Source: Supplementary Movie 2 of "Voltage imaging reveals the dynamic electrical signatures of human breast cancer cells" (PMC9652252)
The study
The authors stain cultured human breast cells with a voltage-sensitive dye and image hundreds of cells at once, to find out whether and how membrane potential varies over time in cancerous and non-cancerous lines.

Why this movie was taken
It is one field of a cultured monolayer, by context MDA-MB-231 (triple-negative breast cancer); the movie's own caption does not name the line, and no drug is mentioned. The dye, di-4-AN(F)EP(F)PTEA, sits in the outer membrane and is excited alternately with blue and green light. Left: raw blue-excited fluorescence, showing the stained cells. Right: the same field as the pixel-wise blue/green ratio change (ΔR/R0), filtered in space and time; darker means hyperpolarisation, lighter means depolarisation. Slow drifts (below about 0.01 Hz) are removed, and only relative voltage is reported. Widefield, 25x objective, imaged at 5 frames/s; video plays at 25 frames/s. No clock is printed. Scale bar 100 µm.

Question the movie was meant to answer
Does membrane voltage change in the cells of this field, and if so in which cells, when and in which direction?

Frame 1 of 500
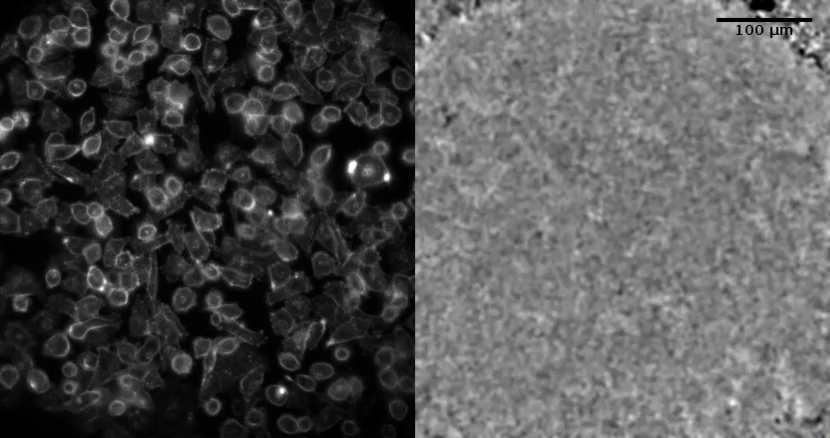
These are cultured human breast cells, by context the triple-negative cancer line MDA-MB-231, and each one holds a voltage across its outer membrane. Pumps maintain the Na+ and K+ gradients, and the balance of open channels sets the potential: K+ efflux hyperpolarises the cell, while Na+, Ca2+ or Cl- leak usually depolarises it. In other work this line rests at a relatively depolarised level, far from the K+ equilibrium potential, so K+ channels opening even briefly could drive a clear negative swing. The dye sits in the plasma membrane, and its blue/green ratio follows voltage while cancelling much of the variation in staining.

The cells form a crowded but incomplete layer, with rounded cells among spread, angular and spindle-shaped ones and bare gaps between. Bright rims around dimmer interiors show that the dye is mostly in the surface membrane; a few intensely stained bodies are probably dying cells or debris. At this moment no cell stands out electrically: the ratio is a fine mottle that does not follow cell outlines, and the extremes at the corners come from weak signal. Absolute resting voltage is not reported, so this is only a baseline. The test is whether individual cells, or neighbours together, depart from it.

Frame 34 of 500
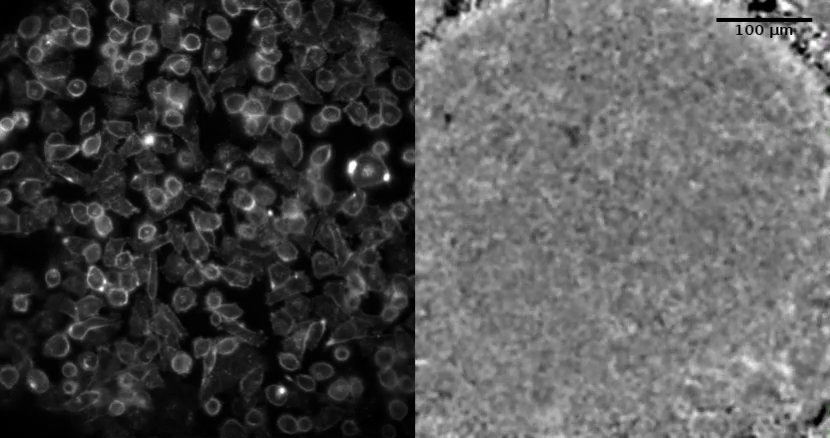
Most of these cells hold their membrane voltage steady over about 6.6 s: across the centre, the ratio still flickers as fine mottle and no whole cell separates from its neighbours. For such cells, inward leak and outward K+ current probably stay balanced, or any swings are smaller than the noise.

The one possible response is in a group of rounded and spread cells near the lower right edge, where lighter patches strengthen over the second half of the interval. Taken as voltage, this would be a modest depolarisation, from more cation or Cl- leak or fewer open K+ channels. However, the patches are streaky and do not fill cell outlines, so slight cell movement or focus change could also explain them. The lightening along the dim border follows the edge of illumination, not cells, and is not convincing voltage change. A small dark spot beside the intensely stained body is similarly doubtful. Cell shapes and positions barely change, and no clear hyperpolarisation has appeared.

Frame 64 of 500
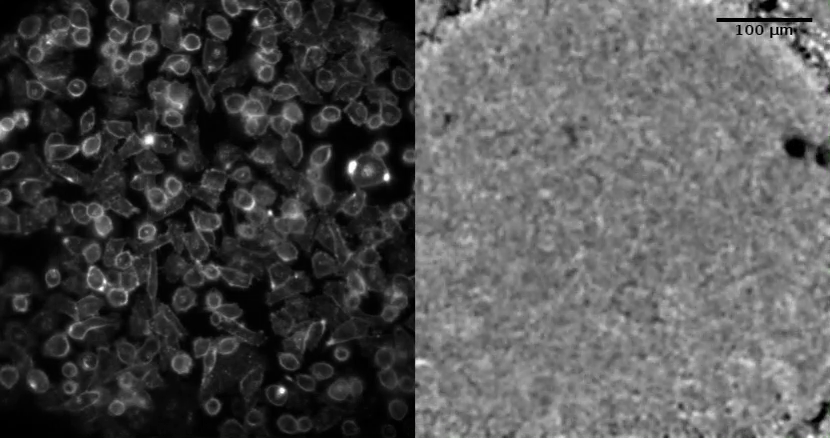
Two rounded cells near the right edge, one just above the large cell flanked by intensely stained bodies and the other about 30 µm away, hyperpolarise together. Both begin to darken faintly around frame 54 and are strongly dark by frame 64, so the swing takes about 2 s and is still strong at the end. Each dark patch is compact and matches a cell that neither moves nor changes shape, which makes this far more convincing as voltage than the earlier mottle.

The likeliest cause is K+ channels opening, perhaps Ca2+-activated ones, pulling a depolarised membrane toward the K+ equilibrium potential; closing of a Na+ leak could also contribute. The shared onset suggests a common trigger, such as a released signal or electrical coupling, though one coincidence cannot show this.

The other cells stay steady. The lighter patches at lower right have weakened without resolving into a clear depolarisation.

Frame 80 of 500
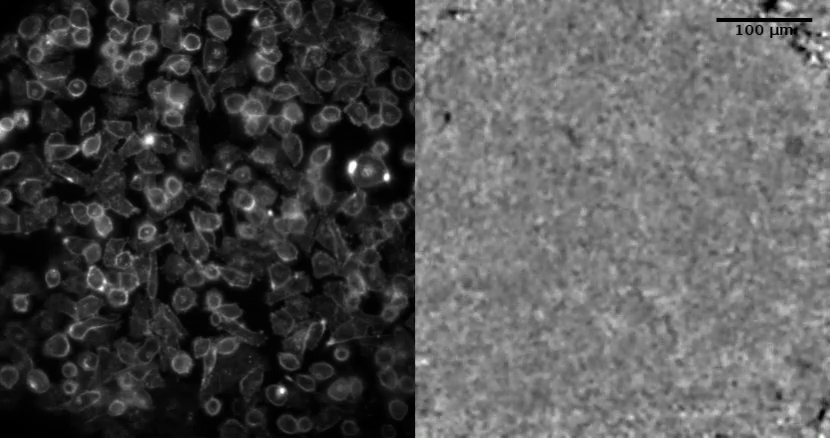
The two rounded cells near the right edge now repolarise, so their hyperpolarisation was a transient and not a lasting shift in resting voltage. Both stay strongly negative until about frame 72, weaken by frame 75, and are near baseline at frame 80, with only a faint trace left in the one above the large cell. The whole excursion lasts about 5 s, with the return taking roughly 1.5 s. Slow-drift removal would not erase a signal this quickly, and neither cell moves, so a real voltage recovery is the best reading.

The K+ channels that probably opened are now likely closing, perhaps as cytosolic Ca2+ is cleared, letting the standing inward leak pull the membrane back up. A membrane normally recharges in well under a second, so channel gating or Ca2+ probably sets this pace, though temporal filtering may stretch it.

Recovering nearly together strengthens the case for a shared trigger or coupling, although the cell bodies look separated. The other cells stay steady, and the lower-right patches fade.

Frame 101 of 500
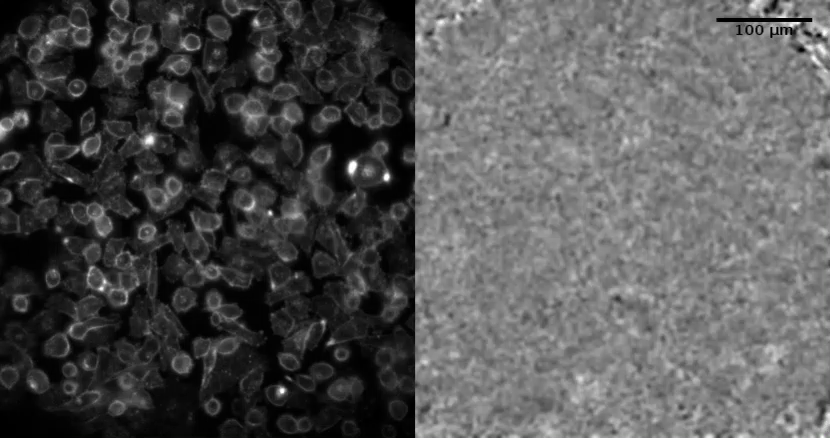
The cells return to electrical quiet. The two rounded cells that hyperpolarised stay near baseline for these 4 s or so, and the faint trace left in the one above the large cell is gone by frame 101. They show no second dip and no clear overshoot toward depolarisation, so the channels behind the transient have probably settled back to their earlier balance. This pause is about as long as the event itself, too short to tell a one-off from slow, irregular firing.

Elsewhere the ratio flickers without following cell outlines, so most cells probably keep inward leak and K+ efflux matched, or change by less than the noise. A light patch among the lower-right cells remains weak and does not fill a cell. A small dark spot at the right edge, from about frame 93, covers only the lower rim of the edge member of the pair and the bare gap below it, while the rest of that cell stays at baseline. A hyperpolarising membrane should darken all round, so weak border signal or slight movement is likelier than voltage.

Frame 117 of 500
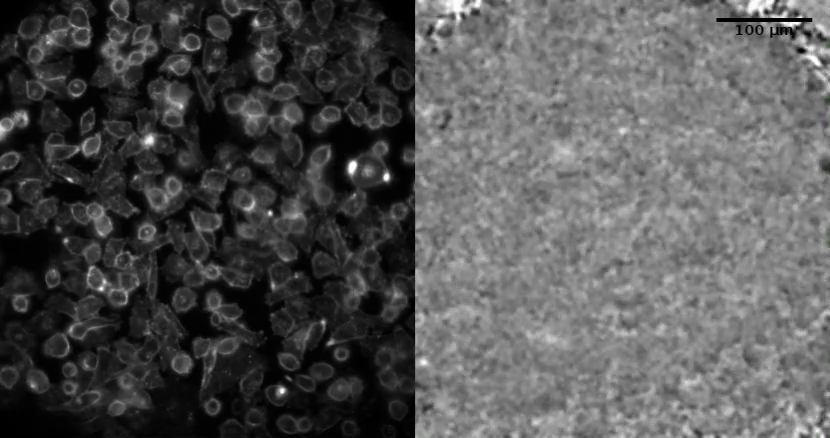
Most cells keep their membrane voltage steady through these 3 s or so, and the pair that hyperpolarised earlier stays at baseline. Their quiet period has now lasted longer than the transient itself, so if they fire repeatedly, the intervals are probably longer than the events.

One small rounded cell among the lower-right group may be starting to hyperpolarise. A compact darkening appears around frame 114 and remains at frame 117, while the cell neither moves nor changes shape. It covers only one flank of the cell and not its whole rim, so slight movement is also possible. If it grows to fill the cell, K+ channel opening would be the likeliest cause; for now it barely exceeds the flicker.

The dark spot at the right edge is still present over the gap below the edge cell, without spreading over that cell, so it still reads poorly as voltage. A light streak near the elongated cells at lower left does not fill any cell, so it is not convincing depolarisation.

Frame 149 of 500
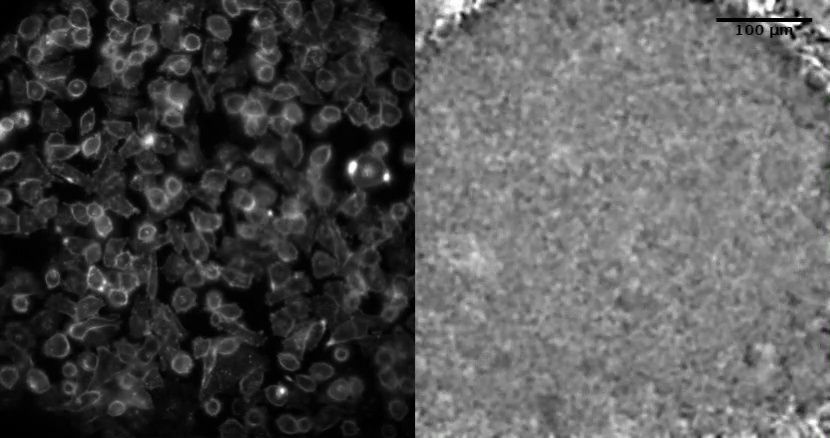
A patch of cells toward the left edge may be starting to depolarise, while most of the field stays steady over about 6.4 s. The ratio there lightens faintly around frame 144 and clearly by frame 149, with no visible cell movement. The lightening spans roughly 50 µm, wider than one rounded cell, and lies over dim, flat cells and part of a bare gap. If it is voltage, more cation or Cl- leak, or fewer open K+ channels, could explain it, but weak staining there could equally let noise through. Persistence and a fit to cell outlines would decide it.

The small lower-right cell does not turn negative as a whole. Its one dark flank persists to frame 149 while the opposite flank lightens, a pairing that slight movement or focus change explains better than hyperpolarisation of one continuous membrane. A faint darkening near the lower edge, from about frame 145, is equally tentative because it lies half over spread cells and half over the gap beside them.

The pair that hyperpolarised earlier has now been quiet for about 14 s, nearly three times the length of its transient, so any repeat is infrequent.

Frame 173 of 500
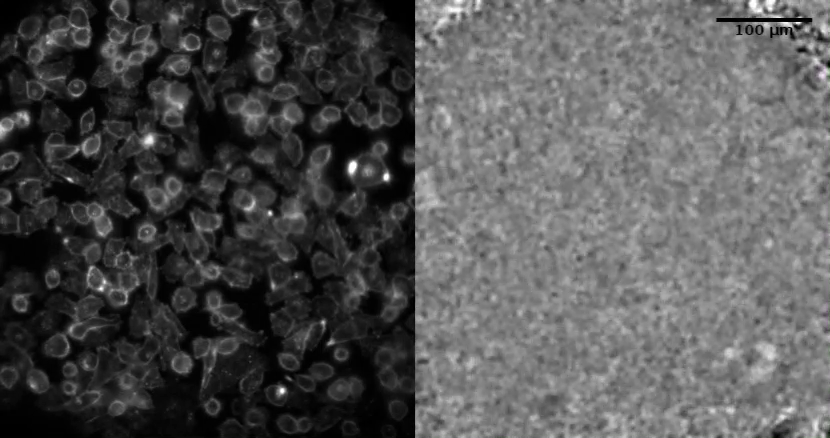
The patch near the left edge that I read as a possible depolarisation now looks more like something drifting through the medium above the cells. It brightens and tightens by frame 153, then fades as it travels about 60 µm toward the left edge, across a bare gap and neighbouring cells, by frame 173, never settling into a cell outline. At roughly 14 µm/s it far outpaces cell crawling. A Ca2+-linked wave can travel at such a speed, about 9-23 µm/s in cultured astrocytes (PMC5640625), but it should light up the cells along its path and not the bare gap. The drift also suggests that the medium over the cells is moving.

The small rounded cell in the lower-right group stays near baseline: its dark flank fades from about frame 165, and the light patches clearest at frame 173 lie beside it on both sides and not on its membrane, so they are poor candidates for depolarisation. The darkening near the lower edge also fades, after about 4 s. Most other cells, including the earlier hyperpolarising pair, stay steady.

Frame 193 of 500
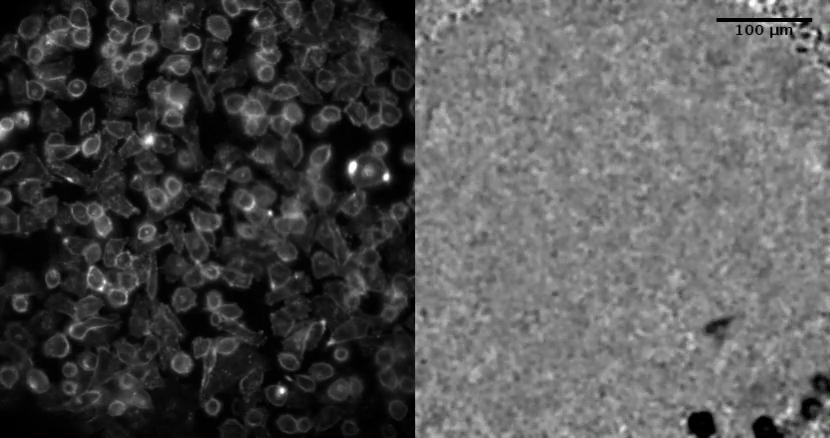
Several cells near the lower-right border hyperpolarise one after another, the strongest response so far. A rounded cell at the bottom edge begins to darken around frame 183 and is fully dark by frame 186. A rounded neighbour about 65 µm along the same edge and a cell near the right edge follow by frame 190. By frame 193 another rounded cell near that edge and an angular cell further into the layer have joined. The dark patches mostly match stationary cells, so weak border signal alone is an unlikely explanation. A dark streak on the border just below the first cell, present from about frame 172, may be an earlier responder cut off by the field edge, but the signal there is too weak to tell.

K+ channel opening, probably Ca2+-activated, remains the likeliest cause. Onsets spread over about 2 s, with the cell furthest into the layer among the last, fit a spreading chemical or mechanical trigger better than direct electrical coupling, which should act almost at once. However, rounded cells in between stay near baseline, so probably only some cells are responsive.

The light patches in the lower-right group fade by about frame 183 without having filled a cell. The earlier hyperpolarising pair stays quiet.

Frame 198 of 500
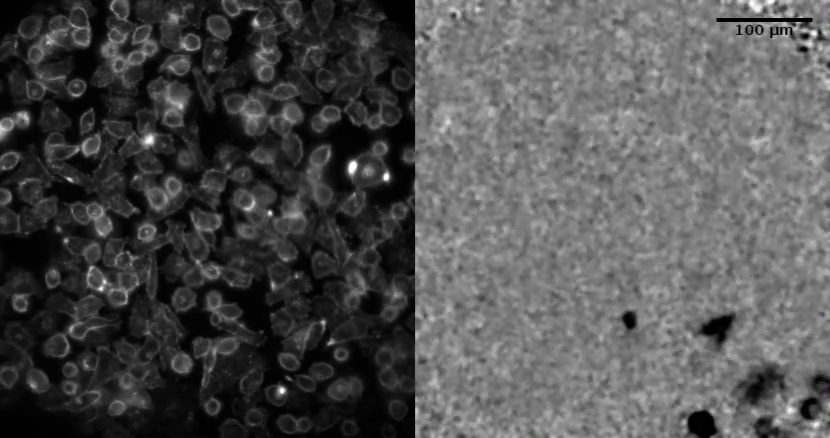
More cells join the hyperpolarisation within 1 s, and it now reaches further into the layer. The angular cell that was dark along one arm becomes negative across its whole outline. A small, compact cell about 90 µm away starts around frame 195 and is fully dark by frame 197 or 198. A rounded cell and the neighbour attached to it, between the angular cell and the lower-right border, darken too, more diffusely. These lie among the cells I described as staying at baseline, so some of them were late rather than unresponsive.

The order follows distance only loosely: cells further from the first responder mostly start later, but the angular cell began slightly before this nearer group. A trigger that spreads through the layer, acting on cells with unequal delays, fits this best, perhaps because each cell takes its own time to raise Ca2+ and open K+ channels. That mechanism is a guess.

The first bottom-edge cell and two near the right edge are weakening, probably starting to repolarise, while the neighbour along the bottom edge stays strongly negative. The rest of the layer remains quiet.

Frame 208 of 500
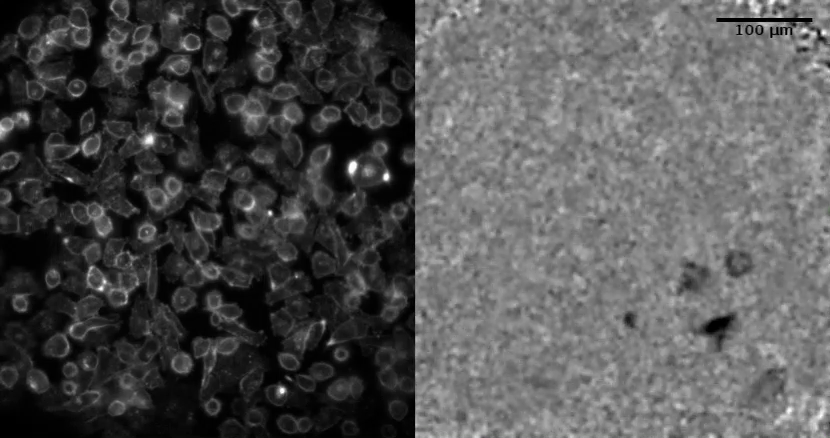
The hyperpolarisation is ending where it began and starting in cells deeper in the layer, so it moves through the cells as a wave. The second bottom-edge cell holds its negative voltage until about frame 201, then returns to near baseline by frame 207, some 3.5 s after its onset; the first one to respond is already back by frame 204, after about 4.5 s. The early responders at the right edge have recovered, the rounded pair beside them is fading, and the small compact cell repolarises from about frame 205. The angular cell remains strongly negative.

About 60-70 µm beyond it, a rounded cell hyperpolarises by frame 203 and an angular neighbour follows by frame 205, both more weakly. The rounded cell's signal is a ring, as expected from dye in its membrane, and neither cell moves.

These two lie about 175 µm from the first responder and start about 4 s after it, an outward pace of some 45 µm/s. That is too slow for direct electrical coupling and fits a spreading signal such as released ATP, a Ca2+ wave or a mechanical disturbance. K+ channels are probably closing in the recovering cells while opening in the new ones. Light patches near the lower-right border could be a depolarising rebound, but noise or filtering could explain them.

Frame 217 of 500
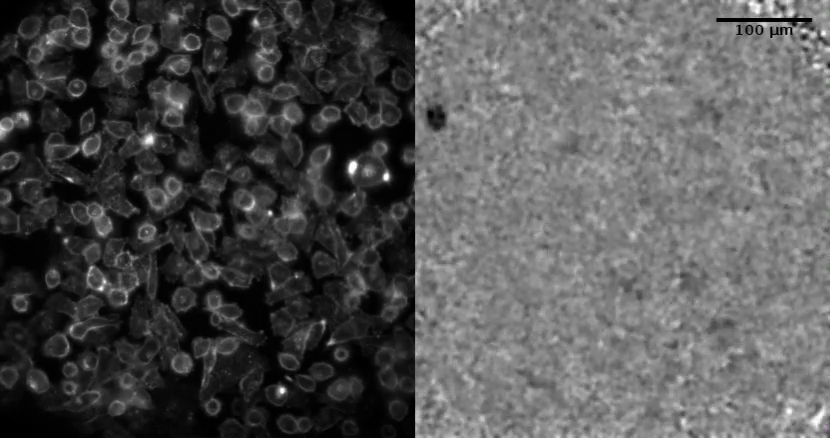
The clustered hyperpolarisation ends in the lower-right part of the layer, and a distant cell begins its own. The small compact cell and the angular neighbour recover by about frames 211-213, and the rounded cell's membrane ring fades by frame 217. The first angular cell weakens from about frame 210 and is almost at baseline by frame 217, roughly 5 s after onset. The late ring-shaped cell stayed negative for nearly 3 s, about as long as most early responders, so it was weaker but not briefer; its K+ channels perhaps opened in smaller number for a similar time.

Near the left edge, an intensely stained cell darkens from about frame 213 and strongly by frame 217. It lies some 370 µm from the angular cell, with no convincing responders between, so nothing shows a signal crossing that gap. Its timing nevertheless fits the outward sequence: it is the furthest cell and the latest so far, starting about 6 s after the first responder. A continuation of the same wave that recruits few cells is therefore plausible, and independent activity remains possible. If this is voltage and not slight movement of bright material, its membrane is still intact, so at least this body is not debris as I first suggested.

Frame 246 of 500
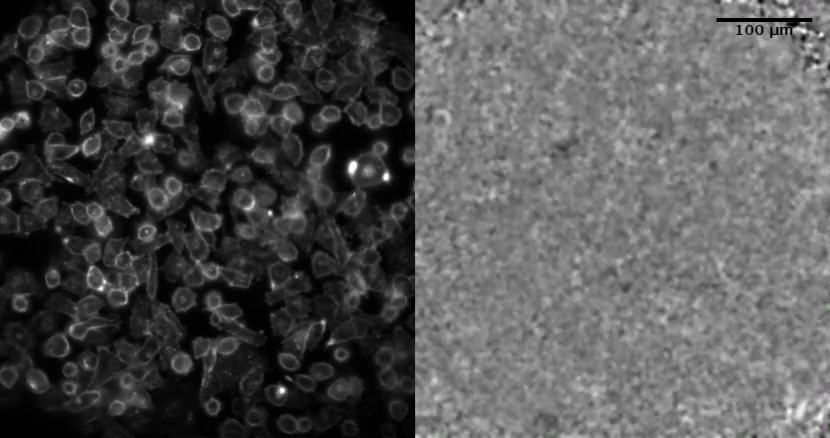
A single rounded cell in the upper cluster now hyperpolarises and recovers, while the distant left-edge cell finishes its own transient. The rounded cell darkens only faintly at frame 217, is strongly negative by 222, still so at 231, nearly recovered at 236 and at baseline by 241, about 4 s in all. K+ channels probably open and close during one Ca2+ rise; the apparent flat hold cannot be read as a true plateau, because the ratio there reaches the darkest value shown.

The rounded cells crowded against it stay at baseline, so strong electrical coupling to them is unlikely. It lies about 165 µm beyond the ring-shaped cell that responded some 3.5 s earlier, and about 340 µm from the first responder, which it follows by about 7 s. It therefore fits the leading edge of the same wave moving from the lower right across the layer at roughly 50 µm/s. The cells between stay silent, so either the signal passes over unresponsive cells or this one fired on its own.

The left-edge cell weakens by frame 222 and is nearly recovered by 227, after roughly 3 s, and settles near its level before the event. The small dark fleck beside the intensely stained body near mid-field does not fill a cell. By frame 246 the layer is quiet again.

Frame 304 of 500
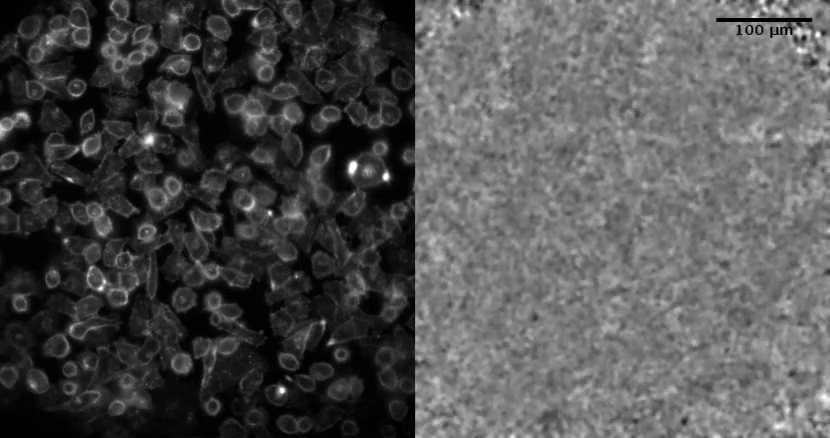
The layer stays electrically quiet for nearly 12 s, with no cell making a clear hyperpolarisation or depolarisation. The clustered responders have now been silent for about 17 s and the first pair for about 45 s. Transients are therefore brief interruptions of a mostly stable potential, and the K+ channels that probably drive them stay near their usual balance unless Ca2+ or another trigger rises.

A compact light spot among the central-right cells is a poor candidate for depolarisation: it is visible from about frame 256 and shifts some 35 µm by frame 294 without adopting a cell outline, at about 4 to 5 µm/s, and has dimmed by 304. Material drifting above the layer fits better than voltage. The dark fleck by the mid-field bright body keeps flickering. The darkening near the lower edge returns around frame 255 and again around 285-304, still at the rim of the spread cells and partly over the gap, so it is no clear transient.

The light patches at the lower-right border linger and then fade without filling cells, which weakens my suggestion of a depolarising rebound.

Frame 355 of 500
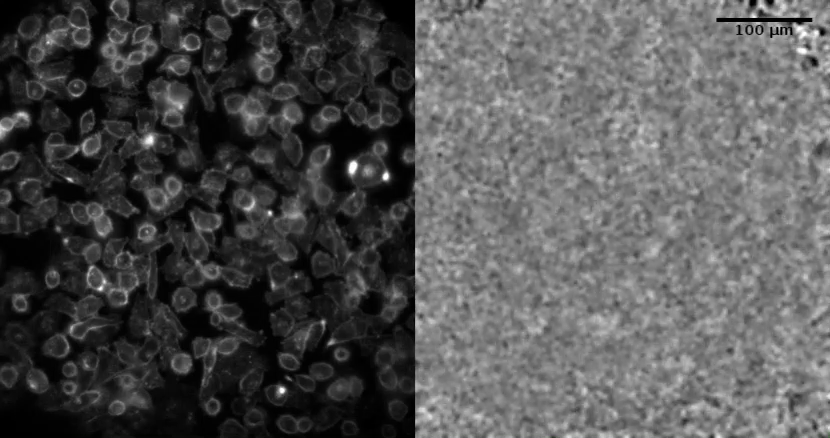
The layer stays electrically quiet for another 10 s or so, and no cell makes a clear swing. A weak dark patch appears at the right edge, hinted at by frame 329, distinct by 338 and still present at 355. It overlaps the upper part of the edge cell of the first pair, but the lower part of that cell does not darken with it, unlike the first event, in which the whole cell turned negative. Averaged over the cell the change is small and no larger than the drift at other places along this noisy border, so it is not convincing as a repeat.

The pair has therefore shown one clear transient and then about 55 s without another. Its partner about 30 µm away also stays near baseline. K+ channels in both probably remain near their usual balance.

The darkening at the rim of the spread cells near the lower edge returns for about 3 s around frames 332-346, in the same place as before. A weak hyperpolarisation there is possible, but the patch reaches over bare gap and so stays unproven. The drifting light spot in the central layer continues slowly across the cells, and the clustered responders remain silent.

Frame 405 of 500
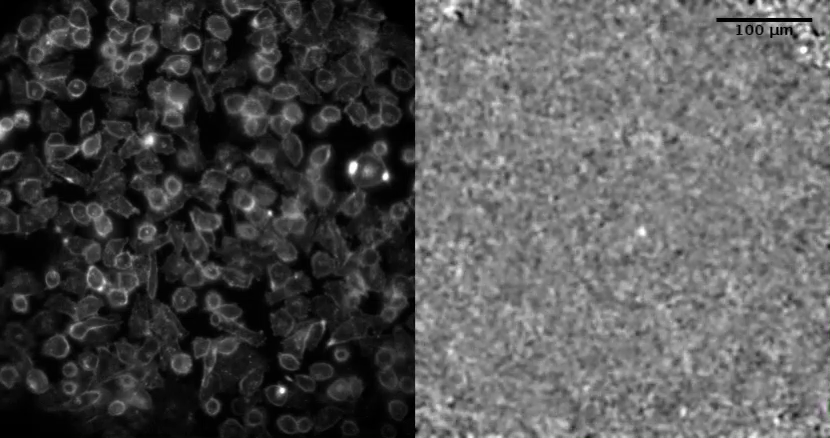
The layer stays quiet over these 10 s, and the edge cell of the first pair shows no clean transient. Its dark patch weakens by about frame 380, but the cell does not return to a steady baseline: darkening moves to its lower rim and the border around it by frame 405. A real hyperpolarisation should rise and fall across the whole membrane, so slow border drift or movement explains this better than K+ channels opening. The cell's partner shows at most a slight drift.

A compact spot in the central part of the layer, visible by frame 388 and strong by 405, lies on the path of the light spot that has been drifting through the layer for the past 30 s and is probably the same material, now nearly stopped. At about 10 µm it is smaller than a cell body and fills no clear outline, so it is unlikely to be a local depolarisation.

The rest of the layer stays quiet, the clustered responders for about 38 s now.

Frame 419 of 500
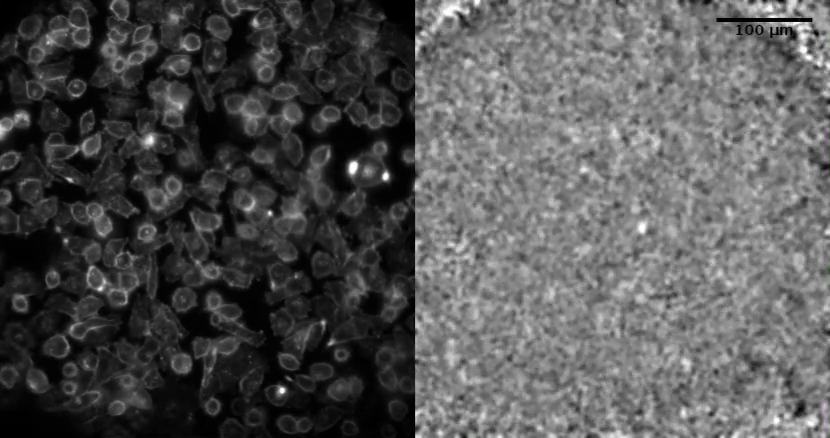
The layer remains electrically quiet over these 3 s or so, with no whole cell clearly leaving baseline, so inward leak and K+ efflux probably stay matched in most cells.

The compact light spot in the central layer persists and strengthens, but it creeps about 5 µm and elongates slightly while still not filling a cell. A depolarising membrane should lighten around its own fixed outline, so a fragment shifting on or above the cells is now likelier still. A pale streak, clearest around frames 410-412, crosses a bare gap beside an elongated lower-right cell and is gone by 417, so it is not convincing voltage either.

In the lower-right group, darkening near a small rounded cell holds from about frame 407 to 417 but is ragged and weaker by 419. With dark specks also appearing at the noisy right edge, a weak hyperpolarisation is possible but unproven. The earlier clustered response is not being repeated, about 40 s after it ended.

